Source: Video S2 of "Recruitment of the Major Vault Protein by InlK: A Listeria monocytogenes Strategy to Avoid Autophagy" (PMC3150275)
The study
The authors ask what InlK does during infection. They look for its partners in the host cell, study one of them, the Major Vault Protein (MVP, the main component of cytoplasmic vault particles), and test for any link with autophagy, a host defence against bacteria in the cytosol.

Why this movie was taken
To follow an autophagy marker and MVP live at a bacterium that carries MVP label. Human Jeg3 placental choriocarcinoma cells were transfected with MVP-tomato (red) and GFP-LC3 (green, reports the autophagosomal protein LC3), then infected for 4 h with Listeria lacking its own inlK gene but over-expressing InlK from a plasmid (ΔinlK+pPRT-inlK). No separate bacterial stain is mentioned. Three panels of the same field: judging by the colours, left GFP-LC3 (grey), middle MVP-tomato (grey), right merge. One image every 5 min for 2 h; 24 frames. No clock or scale bar is visible.

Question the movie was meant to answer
How are the GFP-LC3 and MVP-tomato signals arranged at the bacterium, and does this change over time?

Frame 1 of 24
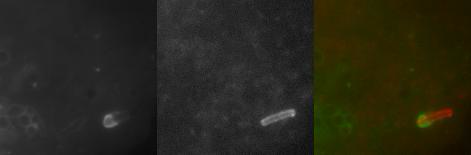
Listeria lives free in the host cytosol after breaking out of its entry vacuole, and there it risks autophagy: the cell tags it, often with ubiquitin and adaptor proteins, and a growing double membrane carrying lipid-linked LC3 wraps it for delivery to lysosomes. From other work, Listeria can evade this by recruiting host proteins such as actin regulators to its surface through ActA (PMC4430529). Here the bacterium over-expresses InlK, a wall-anchored surface protein, and the test is whether MVP gathered on the bacterium coexists with LC3 or keeps it away. Vaults are large ribonucleoprotein particles built mostly of MVP and normally dispersed in the cytoplasm.

About 4 h into infection, this bacterium already wears MVP around its whole length: MVP-tomato draws a hollow rod, as expected for a surface coat, above a weak diffuse cytoplasmic pool. GFP-LC3 instead forms a bright cup around one pole, slightly wider than the MVP coat, that thins into a faint open-ended sleeve reaching about two-thirds of the way along. So MVP and LC3 share one end, while the far third has MVP without LC3. The cup could be a phagophore starting to engulf the bacterium, or LC3-marked vacuole membrane it is leaving; one frame cannot say. Elsewhere, LC3 marks a few puncta and, toward the cell interior, a cluster of rings and elongated outlines without MVP. They could be vesicles, or membranes loosely enclosing uncoated bacteria; without a bacterial stain neither is shown.

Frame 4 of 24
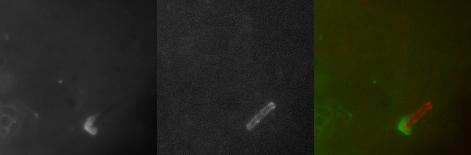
The LC3 membrane stays attached to one pole of the bacterium but loses ground along it. The faint sleeve that first reached about two-thirds of the way now ends at about 40% of the rod's length, so the bacterium is more exposed than at the start. Over about 15 min the rod swings to a steeper angle, mostly in the first 5 min, and later drifts through the cytoplasm, with the cup moving with it. The cup, rounded at first, opens into a wedge, and the MVP-coated pole now sits nearer its inner face, so the two signals overlap less. The rod may be sliding out of the cup, although movement between the two channel exposures could add some offset.

A phagophore closing on its target should creep toward the far pole; this one recedes. That favours LC3-marked membrane being left behind, or a phagophore that has stalled and is withdrawing. MVP still coats the whole rod, so InlK probably keeps holding vaults there. The coat and diffuse pool both dim while the outline stays sharp and LC3 does not dim, so bleaching or weaker excitation of the MVP label explains this better than focus or MVP loss.

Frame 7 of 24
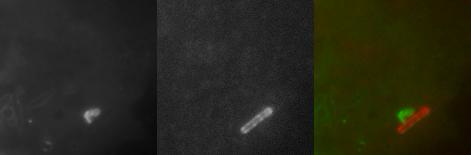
The bacterium has pulled its pole out of the LC3 cup, so a phagophore closing steadily over that end now looks unlikely. At first the LC3 membrane contracts into a compact crescent capping only about the last quarter of the rod. Within the next 5 min the rod shifts relative to it, leaving the pole bare of LC3 and the membrane against one flank. It stays there, arched, with its hollow side facing the rod and only a narrow zone of contact.

MVP still outlines the whole rod, including the pole that was just uncovered, so the coat does not depend on LC3 membrane and was not stripped off as the two separated. The coat brightens step by step and is now as bright as at the start, with its outline sharp throughout. Recovery of the dimmed label would explain this, possibly with fresh MVP joining the coat, though nothing here separates the two.

The LC3 structure may be a failed phagophore or shed vacuole membrane, still tethered or merely lying alongside. Bacterial movement, perhaps actin-driven, could have pulled them apart, but actin is not labelled. That MVP blocks LC3 from spreading remains a guess.

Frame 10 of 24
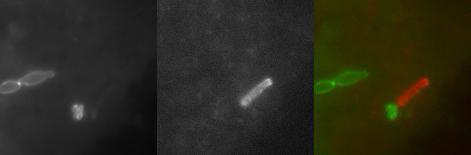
The bacterium and the LC3 membrane have come apart. Within 5 min of lying against the flank, the LC3 structure sits beyond the rod's lower end, with a clear gap between them. The gap is still open 5 min later, so any earlier tether was weak or has broken. The membrane also folds into a compact, lumpy clump, probably collapsed membrane or clustered vesicles. This assumes it is the same structure, which its brightness and size support.

The clump then comes back beside the lower pole, but LC3 neither cups the pole nor spreads along the rod. Chance contact in moving cytoplasm therefore fits better than renewed engulfment. MVP still covers the entire bacterium, with no LC3 along it, so the coat persists without this membrane. That fits MVP shielding the surface but does not prove it.

Elsewhere, two spindle-shaped LC3-lined compartments, joined at a bright spot, become prominent. They carry no visible MVP coat. Fainter outlines were there before, so they may simply have moved into focus; their contents are unknown.

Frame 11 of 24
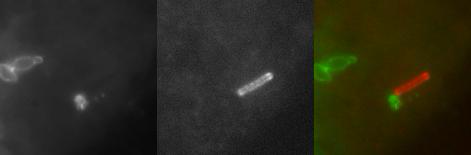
The bacterium still escapes LC3 wrapping, even though the LC3 clump stays close to its lower pole for another 5 min. The rod tilts to a shallower angle and the clump remains beside the same end, so weak adhesion or confinement in the same patch of cytoplasm is as plausible as chance contact. LC3 forms no new cup, and MVP still outlines the whole rod, including the nearby pole.

The clump rearranges from several small lobes into a rounder lobe with a darker centre and a short bright one. This fits clustered vesicles better than a single collapsed sheet. A few faint LC3 dots lie off the bacterium's flank, not on its coat; they could be small vesicles, possibly shed from the clump.

The two LC3-lined compartments shift and bend about their bright junction, which persists, so they are probably physically attached. They still lack MVP, and their contents remain unknown.

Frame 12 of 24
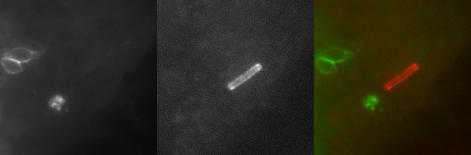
The bacterium and the LC3 clump separate again within 5 min, so any adhesion between them was weak or short-lived. Both shift in roughly the same direction, but the clump travels farther, opening a clear gap at the lower pole. Shared cytoplasmic drift may carry both, with the clump also moved on its own, perhaps by motors, although no motor or cytoskeleton is labelled.

MVP still outlines the whole rod, including the pole that was beside the clump. LC3 leaves no detectable patch there, so their closeness did not transfer LC3 membrane onto the coat.

The clump again resolves into several bright lobes with a small dot beside it, which further supports clustered vesicles. The dots off the bacterium's flank are no longer visible there; they may have moved or left focus.

The two LC3-lined compartments now appear as closed outlines pressed together along a bright shared edge. Two apposed membranes would explain that brightness, suggesting docking rather than a single bright spot; sharper focus probably helps reveal it.

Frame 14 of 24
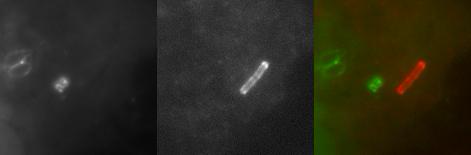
The bacterium and the LC3 clump meet once more and part within 5 min, again without engulfment. The clump reaches the lower pole as the rod tilts shallower, but it only touches end-on. The rod then swings steeper and the clump retreats, leaving a wide gap. Repeated brief contact with the same pole suggests two neighbours jostling in one patch of cytoplasm, although a loose, unlabelled link is possible.

The rod pivots but moves less than its own length per interval. In other work, Listeria on actin tails travels micrometres per minute, so sustained actin propulsion looks unlikely here, weakening my earlier suggestion that it drove the separation.

MVP stays continuous around the rod, with no LC3 left on the touched pole. The clump keeps its lobes and size, so it is neither dispersing nor spreading as a phagophore.

The two LC3-lined compartments turn and stay joined at their bright edge; their fainter outlines probably reflect focus.

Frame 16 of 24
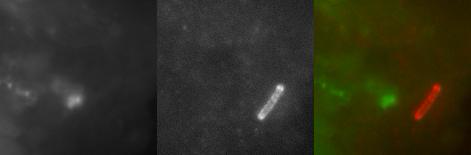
The bacterium stays free of LC3, and even its neighbourhood with the clump is loosening. The gap widens as the clump pulls back over the first 5 min, while the rod barely moves. In the next 5 min the rod moves by about three-quarters of its own length, but the joined LC3 compartments move about as far in much the same direction and the cell margin shifts outward with them, so shared cytoplasmic, cell or field drift explains this better than bacterial propulsion. The clump takes a different path, so it also moves independently and is not rigidly linked to the rod. MVP remains continuous around both poles and flanks.

A slender LC3-lined compartment, close to the bacterium's length and without visible MVP, appears above the clump, then seems to become the haze beside it, apparently out of focus. It could enclose an uncoated bacterium, but no bacterial stain tests this. Blur also hides the clump's lobes while the rod stays sharp, suggesting they lie at different depths; LC3 loss or vesicle fusion need not be inferred.

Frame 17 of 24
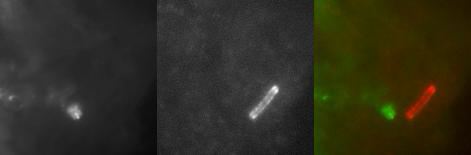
The bacterium and the LC3 clump drift closer again without making contact, so the widening gap of the last interval was not a lasting departure. The clump moves about a third of the rod's length and comes level with its lower pole, while the rod shifts sideways by much less and tilts slightly shallower. Their different directions again argue against a rigid link. Small, irregular steps by both fit jostling in the cytoplasm better than the clump being recruited to the bacterium.

MVP still outlines the whole rod, and LC3 is undetectable on it, even at the pole nearest the clump. The clump's lobes are distinct again at much the same overall size, which supports my reading that their blurring was focus and not fusion or LC3 loss.

The fainter LC3 haze travels roughly with the clump but stays blurred, so it probably lies at another depth; whether the two are attached is unclear. Whether it encloses an uncoated bacterium remains untested.

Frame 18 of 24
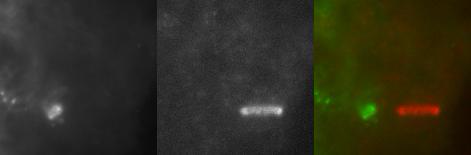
The bacterium and the LC3 clump part again, and mostly the clump leaves. It travels about half a rod length away from the bacterium while the rod's centre moves much less, so the gap grows by about half. The clump heads toward the side where the diffuse LC3 signal and other LC3 puncta are stronger, probably the thicker cell interior. Motor transport along microtubules could carry it there, but one step cannot separate that from drift.

The bacterium meanwhile pivots by nearly 50 degrees at nearly constant apparent length, so it turns close to the focal plane and is not held along its side. Its near pole now points toward the clump, yet carries no detectable LC3, and MVP remains continuous from pole to pole.

The clump shows two elongated bright parts with faint dots beside it, again consistent with regrouping vesicles. The LC3 haze stays near the clump but is fainter and less extensive, probably through focus.

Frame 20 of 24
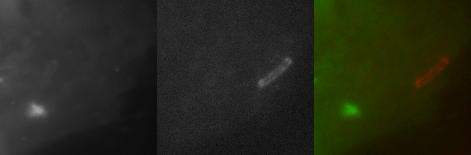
The bacterium and the LC3 clump now go separate ways, leaving the rod with no large LC3 membrane near it. Over 10 min the clump moves steadily toward the cell interior, while the rod first tilts and then shifts by about three-quarters of its length in the second 5 min. The gap grows to more than a rod length. In that second step the nearby cell margin draws in by about the same distance and direction as the rod, so retraction or drift probably carries the rod; the clump, deeper in, follows its own path. Sustained actin propulsion is not needed to explain the move.

MVP still encloses the whole rod. The coat loses about half its brightness in the second step, and the diffuse MVP pool dims too, yet the outline is sharper than 5 min before. Bleaching or weaker excitation of the label therefore explains this better than focus or vault loss.

A tiny LC3 dot now overlies the rod's flank. It hardly moves in the last 5 min; the rod is carried onto it. So it is probably a vesicle that the bacterium passes over, perhaps at another depth, and it forms no cup or patch.

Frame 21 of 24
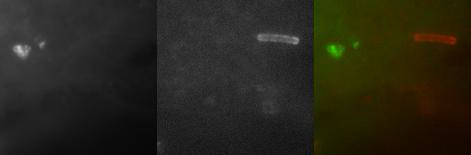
The bacterium and the LC3 clump are both carried a long way in much the same direction within 5 min, probably by cell retraction, cytoplasmic flow or field drift. The rod shifts by about four-fifths of its length and pivots about 45 degrees; the clump travels about one and a half rod lengths. Their unequal steps leave the gap still wider than a rod length, so they are not rigidly linked.

MVP again draws a sharp, continuous outline around the whole bacterium. The coat has regained only part of its brightness, while the diffuse pool has recovered most of its own. That fits a label recovering from bleaching or a weak exposure, with the coat perhaps refilling slowly from the pool; it does not point to vault loss. LC3 is undetectable along the rod, and the tiny dot over the flank is gone, which fits a passing vesicle better than the start of engulfment.

The clump resolves into several lobes, with a smaller LC3 body beside it that may have split off or moved into focus. Faint, partly ring-like MVP patches without visible LC3 appear away from the bacterium; they could be vault clusters or another coated bacterium out of focus.

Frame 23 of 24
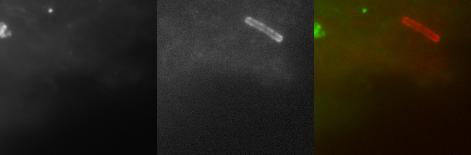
The bacterium remains sealed in its MVP coat and free of LC3, with no sign that the autophagy machinery is renewing its attack. MVP runs unbroken around both poles and flanks while the rod moves only about a quarter of its length per 5 min and pivots by about 25 degrees in all, mostly in the second step.

The LC3 clump moves little at first, then about half a rod length toward the cell interior, leaving a gap approaching two rod lengths. The cell margin draws in behind both, so retraction or field drift probably contributes. The smaller LC3 body beside the clump disappears as a lobe appears on the clump's side and a compact dot appears farther away. It may have rejoined the clump or become that dot; 5 min sampling cannot tell.

The ring-like MVP patches shift and fade into haze without resolving into a rod, which weakens the idea of another coated bacterium.

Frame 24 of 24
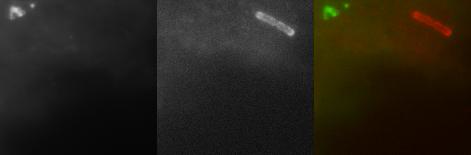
The bacterium ends the two hours still in its MVP coat, with no detectable LC3. The rod shifts about a third of its length while the LC3 clump moves over half a rod length; both follow the retreating cell margin, so shared retraction or drift probably contributes. The gap stays well over one and a half rod lengths. The compact LC3 dot instead moves against this drift and ends beside the clump, suggesting vesicle transport, perhaps by motors, although fusion is not visible.

The bacterium has been growing under its coat: the MVP-outlined rod is now about a quarter longer than at the start, after lengthening steadily at much the same width. MVP runs unbroken over the longer surface, so more MVP has probably joined it or the existing coat has spread. No clear constriction marks a division site.

Overall, MVP and LC3 shared one pole only at the start; the LC3 membrane then receded, separated, met the rod again briefly and never spread along it, while MVP persisted. This fits InlK-recruited MVP helping the bacterium avoid autophagy, but one bacterium without an uncoated comparison cannot establish cause.

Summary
Listeria in the host cytosol risks being wrapped by LC3-bearing autophagic membrane. This bacterium over-expresses InlK, which probably holds the MVP coat on its surface. At the start (0 min, about 4 h into infection), MVP-tomato already outlines the whole rod, while GFP-LC3 cups one pole and thins into a faint sleeve over about two-thirds of the length. The sleeve recedes to about 40% by 15 min and the cup to a quarter by 20 min. By 30 min the pole has slipped out, leaving LC3 membrane against one flank; it then separates and folds into a lobed clump, probably clustered vesicles. At 45, 50 and 60 min the clump touches the same pole without cupping it or leaving detectable LC3 on it. It then mostly moves away, ending about 1.7 rod lengths off at 115 min. MVP stays continuous throughout while the rod grows about 24% longer. Its two sudden dimmings (frames 3 and 20) affect coat and pool together with a sharp outline, so bleaching or weak excitation explains them better than focus; the coat brightens again over about 20 min. The rod pivots and moves in small or drift-sized steps, too slowly for sustained actin propulsion. Late on, the cell margin draws in, carrying both along.

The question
MVP covers the entire bacterium in every frame, whereas LC3 is confined to one end at first and then lost from it. The signals share an end in frame 1, overlap less by frame 4 and separate at the pole by frame 6, with flank contact to frame 7. Later contacts (frames 10, 11 and 13) are side by side or end-on, with no LC3 spreading over MVP; frames 20–24 show them well apart. The movie therefore answers how the signals are arranged and change clearly, for this one bacterium. It only partly supports MVP protecting against autophagy: it has no uncoated comparison, and the first LC3 cup could be a phagophore or vacuole remnant. In the study's Video S3, LC3 likewise stays as a hook at one end of MVP-coated bacteria without closing, but there it does not detach. In another Listeria strain, 10403S, deleting inlK did not impair autophagy evasion and MVP recruitment was not seen (PMC4430529), so the mechanism may depend on strain.

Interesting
1. The LC3 membrane outlasts its contact with the bacterium, persisting as a lobed clump for over an hour. It may be a stalled autophagic structure or damaged vacuole; for Salmonella, phagophores form mainly where ruptured vacuole membrane remains (PMC8629118), so it could be both. That it derives from the cup is likely; its nature is uncertain. Galectin-3, ubiquitin, p62 and LAMP1 markers, plus correlative electron microscopy, would distinguish these.

2. LC3 lines a cluster of rings and elongated outlines without MVP from frame 1, and two joined, spindle-shaped compartments in frame 10. The fully visible spindle is nearly as long as the bacterium but wider than its coat. They could loosely hold uncoated bacteria, giving a natural comparison, or be empty vesicles; in other epithelial cells, LC3-positive vacuoles can hold several Listeria (PMC7580998). Confidence is low. A constitutive bacterial fluorophore would test this, with ΔinlK and MVP-depleted cells as comparisons.

3. The coated rod grows but completes no division in 115 min. Its 24% lengthening would take roughly 6 h to double, against about 80–100 min for cytosolic Listeria in other epithelial cells (PMC11838505, PMC7580998). The caption of Video S3 reports that MVP-positive bacteria divide efficiently, so the coat alone need not block division; imaging stress or InlK over-expression may slow this one. Slow growth is fairly certain; the cause is unknown. Length tracking with a viability reporter, with and without MVP or InlK, would test this.

